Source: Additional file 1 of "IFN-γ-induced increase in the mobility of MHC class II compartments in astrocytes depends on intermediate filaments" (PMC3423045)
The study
The authors grow primary astrocytes from the cerebrum of 1-day-old mice, either wild type or lacking the intermediate filament proteins GFAP and vimentin. They track vesicles in living cells with or without the cytokine interferon-γ, and before and after adding ATP, to test what intermediate filaments do in vesicle traffic.

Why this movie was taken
It is the baseline case, wild-type astrocytes without interferon-γ and without ATP. Cells were loaded with Alexa Fluor 546-dextran for 16 h and washed for 3 h, a procedure used to label late endosomes/lysosomes; bright spots are dextran-labelled vesicles, shown here in greyscale. Confocal time-lapse, one image every 2 s, tracked for 30 s. Coloured circles and lines are overlays marking individual tracked vesicles and their tracks; lines are already drawn in the first frame. The meaning of the different colours and of the red square in the corner is not stated. Single panel; no scale bar or clock.

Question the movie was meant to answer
Do the labelled vesicles move in untreated wild-type astrocytes, and if so how far and in what manner?

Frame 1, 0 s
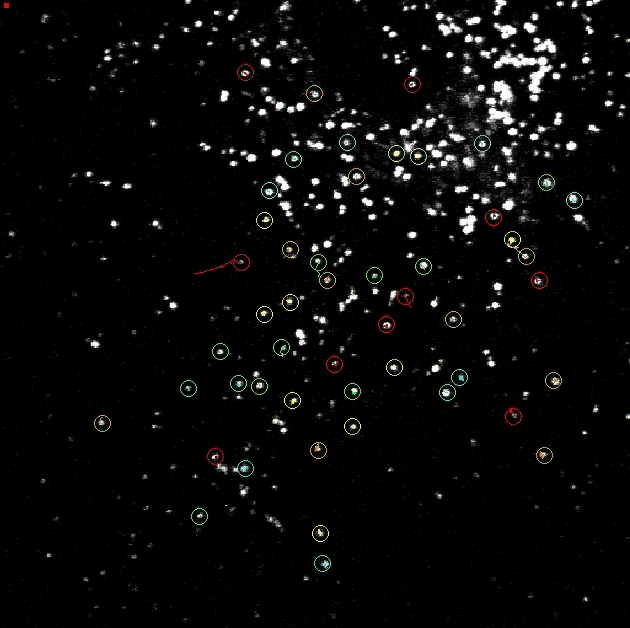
These wild-type astrocytes took up dextran by endocytosis and, after the 3 h wash, should hold it mainly in late endosomes and lysosomes, so each bright spot is one such vesicle or an unresolved cluster. In cells generally, kinesins carry these organelles outward along microtubules and dynein carries them inward, with long pauses during which they jiggle, held by tethers and the crowded cytoplasm. Here GFAP and vimentin are intact but unlabelled; the study asks whether that network guides or hinders traffic, and this untreated cell type sets the baseline.

The vesicle population is polarized: vesicles crowd and merge into patches in one region, then thin out into scattered, often dimmer spots. The crowded zone is probably perinuclear, where lysosomes typically gather near the microtubule-organizing centre, although neither nuclei nor cell borders are labelled, and more than one cell may be present.

One frame cannot show motion, but the tracks already drawn, presumably covering the whole 30 s, suggest most followed vesicles stay within about their own diameter. A few go farther, and one track runs long and fairly straight away from the crowded zone, as expected of motor-driven transport. The coming frames must confirm this.

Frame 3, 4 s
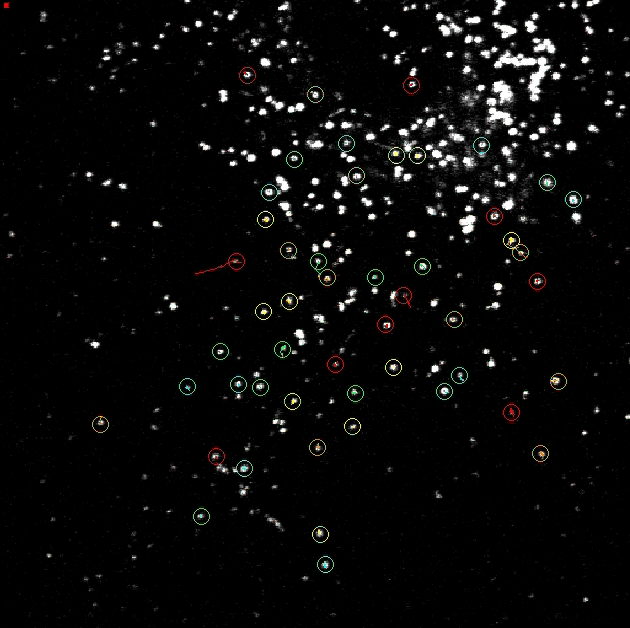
Over these 4 s most of the astrocytes' vesicles stay put: they shift by less than their own width, and in differing directions, so this is local jiggling in place rather than drift of the whole cell or stage. The crowded zone keeps its arrangement, as expected if many lysosomes there are paused, tethered or hemmed in; which of these applies cannot be seen here.

A minority move more. The vesicle with the long track advances outward in two small, similar steps along its line, with most of the path still ahead, which supports the reading that the lines show the whole recording. Its slow, consistent heading fits kinesin-driven transport, though two steps are weak evidence. Below the crowded zone, one of two neighbouring vesicles barely moves and then steps about a vesicle width toward the other, while that partner shifts by most of a width, slightly closer, and returns, so displacement alone does not mean sustained transport.

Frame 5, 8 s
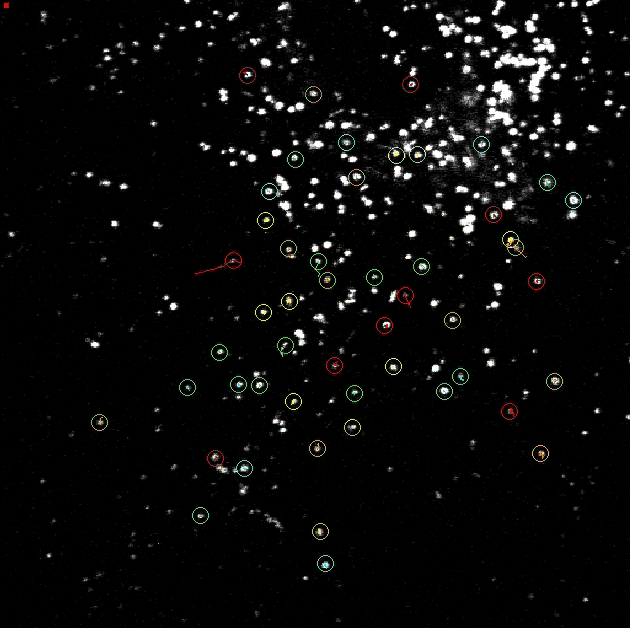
A few vesicles now show directed runs, while most still jiggle in place and the crowded zone keeps its arrangement. The clearest run belongs to the vesicle just below the crowded zone that had stepped toward its neighbour: it takes two more steps on the same heading, covering about one vesicle width, and now almost touches a partner that hardly moves. Its repeated heading revises the earlier caution about this vesicle, since random jiggling would tend to reverse. It moves toward the crowded zone, so dynein would be the likely motor if that zone is perinuclear; contact or fusion with the partner cannot be judged.

The vesicle with the long track keeps creeping outward by small steps. If its line covers all 30 s, it must speed up later, which suggests stop-and-go transport. In the sparser region, another vesicle hardly moves and then shifts by about half its width toward the crowded zone, so vesicles are moving in both directions.

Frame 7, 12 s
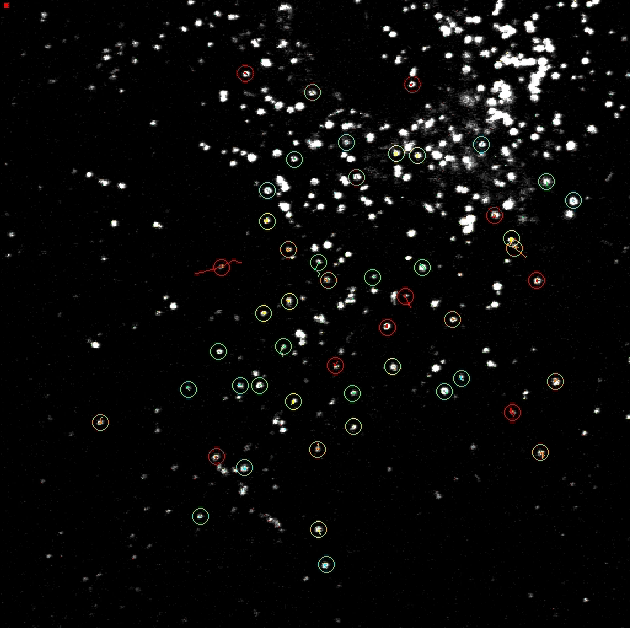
Motor-driven transport in this astrocyte is intermittent: one vesicle speeds up while another's run stalls. The outward-moving vesicle on the long track lengthens its steps, covering about two vesicle widths in 4 s, more than in the previous 8 s. This bears out the predicted acceleration and favours active transport over diffusion, probably kinesin pulling with fewer interruptions. Its path also bends as it accelerates; a curved microtubule or a switch between filaments could explain this, but neither is labelled.

It is not the only runner. In the sparser region a dim vesicle outside the tracked set covers about two widths almost parallel to it, past neighbours that stay still, so this is not local flow. Beside the crowded zone another dim, untracked vesicle jumps about two widths, appearing stretched along its path.

The vesicle just below the crowded zone has stopped advancing and shifts back and forth by less than its width beside its partner, with no sign of fusion. Its motor may have detached, or an obstacle or tether may hold it. Most other vesicles still jiggle in place, so long-range movement involves only a minority.

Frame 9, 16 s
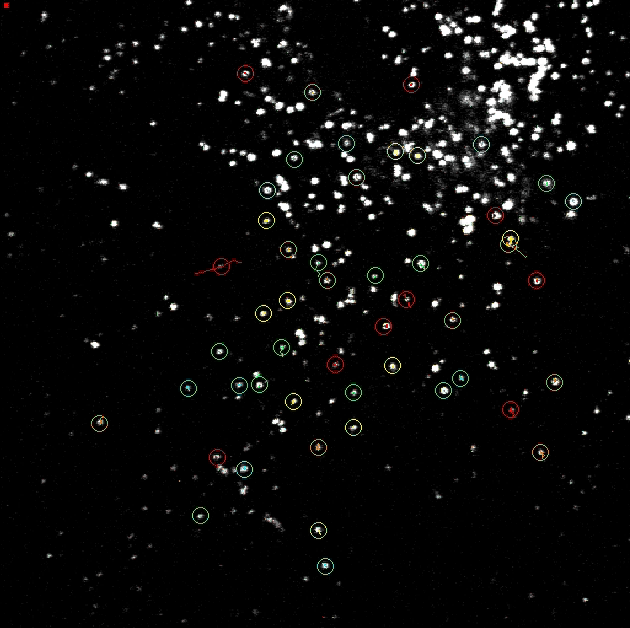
The fastest transport so far belongs to the dim, untracked vesicle beside the crowded zone: it runs about four vesicle widths in 4 s, nearly three of them in the first 2 s, and ends next to a stationary spot. So long a run on a steady heading is best explained by a motor on a microtubule. The untracked vesicle in the sparser region also keeps its outward heading, for more than a width and a half.

The long-track vesicle has stalled instead, so its faster phase was a short burst. Its signal stays within a small fraction of its width, about halfway along its path. With much of its line still ahead, this is probably a pause before another run. Motor detachment, opposing pull by dynein or an obstacle could each explain it, and intermediate filaments are one candidate obstacle that cannot be seen here.

The vesicle just below the crowded zone shifts about one width in 2 s, passing alongside its partner, then holds, although overlap of the two signals makes its exact position less certain. Most others jiggle in place.

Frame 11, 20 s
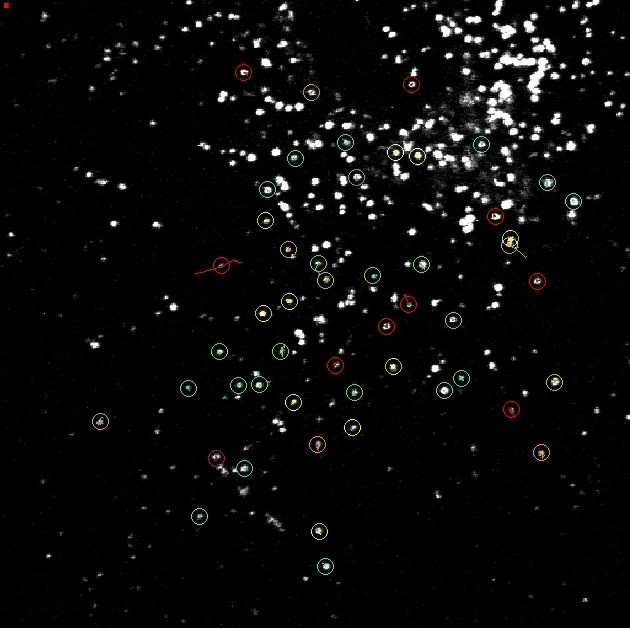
The astrocyte's vesicles are now mostly in the paused phase of stop-and-go transport. The long-track vesicle stays within a small fraction of its width of its 16 s position, so its stall has lasted about 8 s, longer than the burst before it. If the line shows the whole recording, it must restart soon. The fast vesicle beside the crowded zone has also stopped near its stationary neighbour, and the sparse-region runner moves nearly a width outward and then halts. The pair just below the crowded zone still holds together.

Among the tracked vesicles, the largest step belongs to one between the crowded zone and the sparser region. It continues a shift begun just before 16 s, moving most of its own width away from the crowded zone in 2 s, and then almost stops. A brief motor pull or release from a tether could each explain it. On the opposite flank of the crowded zone, a brighter, untracked vesicle creeps about one width in two even steps toward a neighbour. These mixed headings argue against local cytoplasmic flow. The rest jiggle or creep, and the crowded zone is unchanged.

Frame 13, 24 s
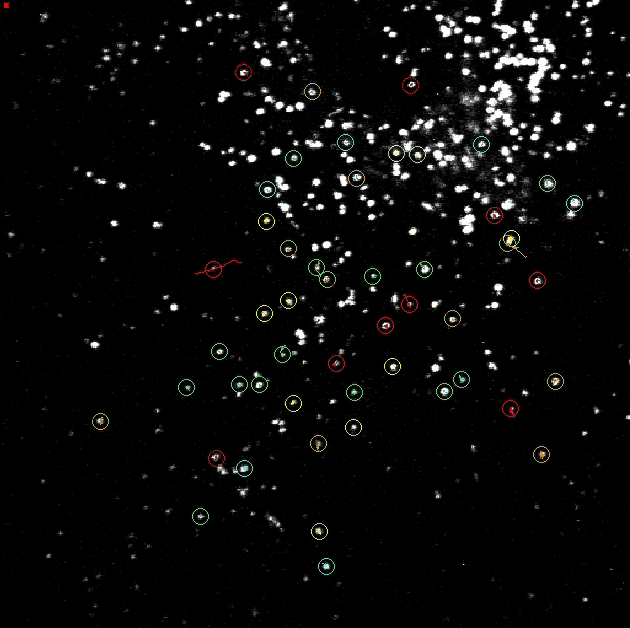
The fastest run of the recording so far now starts beside the crowded zone: a dim, untracked vesicle appears at the edge of a bright one and seems to move about five vesicle widths away from it in 4 s. A motor pulling it off along a microtubule is the likely cause. It may have budded from the bright vesicle or merely lain against it, and linking so faint a signal between frames is not certain.

The long-track vesicle has restarted, as predicted, so its 8 s stall was a pause between runs. It moves outward along its line by under half its width in the first 2 s, then by about twice that in the next 2 s. Resuming the same heading points to renewed motor pulling, probably by kinesin on the same or a similarly oriented microtubule.

One vesicle between the crowded and sparser regions shifts by most of its width away from the crowded zone, but this largely undoes its earlier drift the other way, as in confined jiggling. The creeping vesicle on the opposite flank now abuts its neighbour, and the two signals can no longer be separated. The close pair below the crowded zone and most other tracked vesicles only jiggle.

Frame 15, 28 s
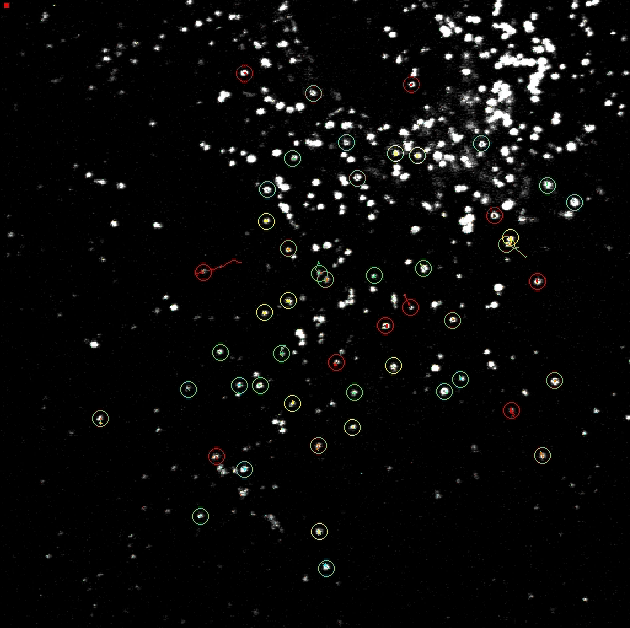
The vesicle on the long track is still being carried outward, but unevenly. It moves about its own width in the first 2 s and half that in the next. Only a short piece of its line remains, which fits the assumption that the lines show the whole recording. A slower step like this could reflect motor detachment, rising drag or a brief hesitation; nothing visible tells these apart.

The dim vesicle that left the bright one beside the crowded zone now shuttles: it falls back about one width and then moves out by more than two. Swings of this size suggest motors of both directions acting in turn, as on vesicles carrying kinesin and dynein together [PMC10662051].

Between the crowded and sparser regions, a vesicle that began moving just before 24 s advances slowly and then steps most of its width toward a nearly stationary neighbour, so that the two almost touch. Such approaches could allow contact or fusion, but both remain separately tracked. Most others still only jiggle and the crowded zone keeps its arrangement, so at baseline these astrocytes combine widespread local confinement with a minority of interrupted or reversing runs.

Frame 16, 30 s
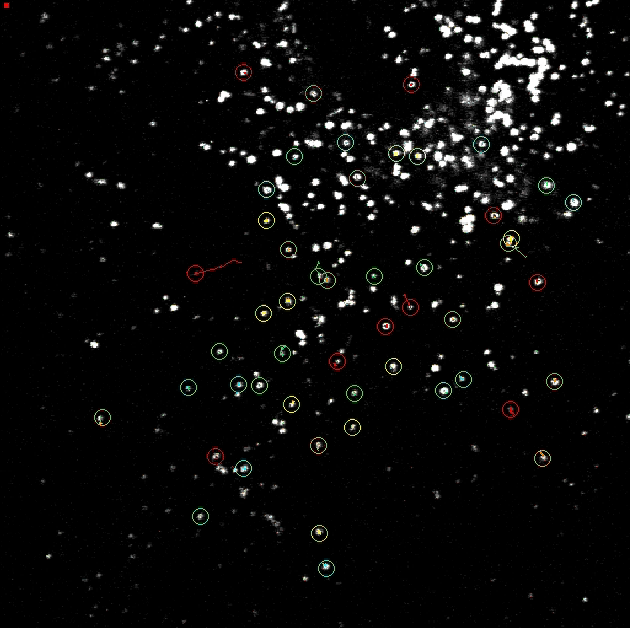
The long-track vesicle speeds up again, moving outward by about its own width or slightly more in 2 s, so the slower step before it was a brief hesitation. Renewed movement on nearly the same heading suggests that its motors, probably kinesin, stayed engaged or quickly re-engaged with the microtubule. Its signal is now faint, perhaps because it is leaving the focal plane. It has reached the end of its line, confirming that this track spans the recording: roughly seven vesicle widths in 30 s, through bursts and a long stall.

The dim shuttling vesicle beside the crowded zone swings back by almost two widths, so its latest outward move did not last. The pair below the crowded zone draws slightly nearer and the other close pair holds, both still separately tracked, so fusion is not shown. Among the other tracked vesicles, shifts stay at or under about half a width in mixed directions, and the crowded zone holds.

At baseline, then, these vesicles do move, but mostly by confined jiggling, with a minority of directed runs. Whether intermediate filaments cause the confinement or guide the runs requires comparison with the GFAP- and vimentin-deficient cells.

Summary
Astrocytes store endocytosed dextran in late endosomes and lysosomes. In cells generally, kinesins carry these organelles outward and dynein inward [PMC9452499], between periods of confined, random motion [PMC3908945]. In this untreated wild-type culture, 46 of about 50 tracked vesicles ended 0–30 s within little more than their own width of where they began, and the crowded, probably perinuclear zone kept its arrangement.

A few tracked vesicles travelled farther. One moved outward about seven vesicle widths: it crept until 8 s, sped up until 12 s, stalled until about 20 s, then resumed a similar heading until 30 s. Kinesin is the likely motor, but neither motors nor microtubules were labelled. Another, just below the crowded zone, moved inward about three and a half widths, mostly by 14 s, then stayed beside a nearly stationary partner. Two more shifted about two widths, mainly after 14 s.

Some untracked vesicles were faster. One beside the crowded zone ran about six widths between 8 and 16 s; another seemed to leave a bright vesicle there, run five widths between 20 and 24 s, then shuttle. A third went outward about five widths in the sparser region. Mixed directions and still neighbours argue against drift or flow. GFAP and vimentin were not visible, so their role remains unknown.

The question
Yes, the vesicles move, but most only locally, and a minority make directed, interrupted or reversing runs. Comparing 0 s with 30 s shows this: most circles end almost where they began, whereas one vesicle has travelled about seven widths and three others two to three and a half. The 8, 16 and 24 s frames show the stop-and-go manner.

The movie answers clearly whether they move and partly how. Distance is only relative without a scale bar, the smallest jiggles cannot be told from tracking error, and motion out of the focal plane is lost. The tracked set largely avoids the dense patches and misses some of the fastest dim vesicles, so it may understate mobility. One movie cannot show what intermediate filaments do.

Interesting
1. The inward-moving vesicle stayed beside its partner from 14 to 30 s; a second pair became close by 28 s. In the ATP recording of what look like the same cells, both pairs are still close but separate spots, which argues against full fusion. Tethering, brief content exchange or chance overlap remain possible. Two dextran colours loaded in separate pulses, with fast three-dimensional imaging, would show mixing.

2. The longest runs belonged mostly to dim vesicles, although the inward-moving one was of ordinary brightness and tracked vesicles showed no clear overall link between brightness and distance. Dim vesicles may be smaller or off focus. Size alone may not explain it: elsewhere, swelling lysosomes slowed their diffusion but not their active transport [PMC3908945]. Confidence is low. Measure intensity against displacement for all vesicles in three dimensions, with Rab5, Rab7 and LAMP1 markers.

3. The longest tracked run stalled for about 8 s, then resumed a similar heading. The vesicle may have met an obstacle, such as a microtubule crossing, or opposing motors may have balanced, as in reconstituted vesicles [PMC10662051]. I am confident of the pause, not its cause. Image labelled microtubules and vimentin alongside the vesicles, and compare pause sites in wild-type and filament-deficient cells.

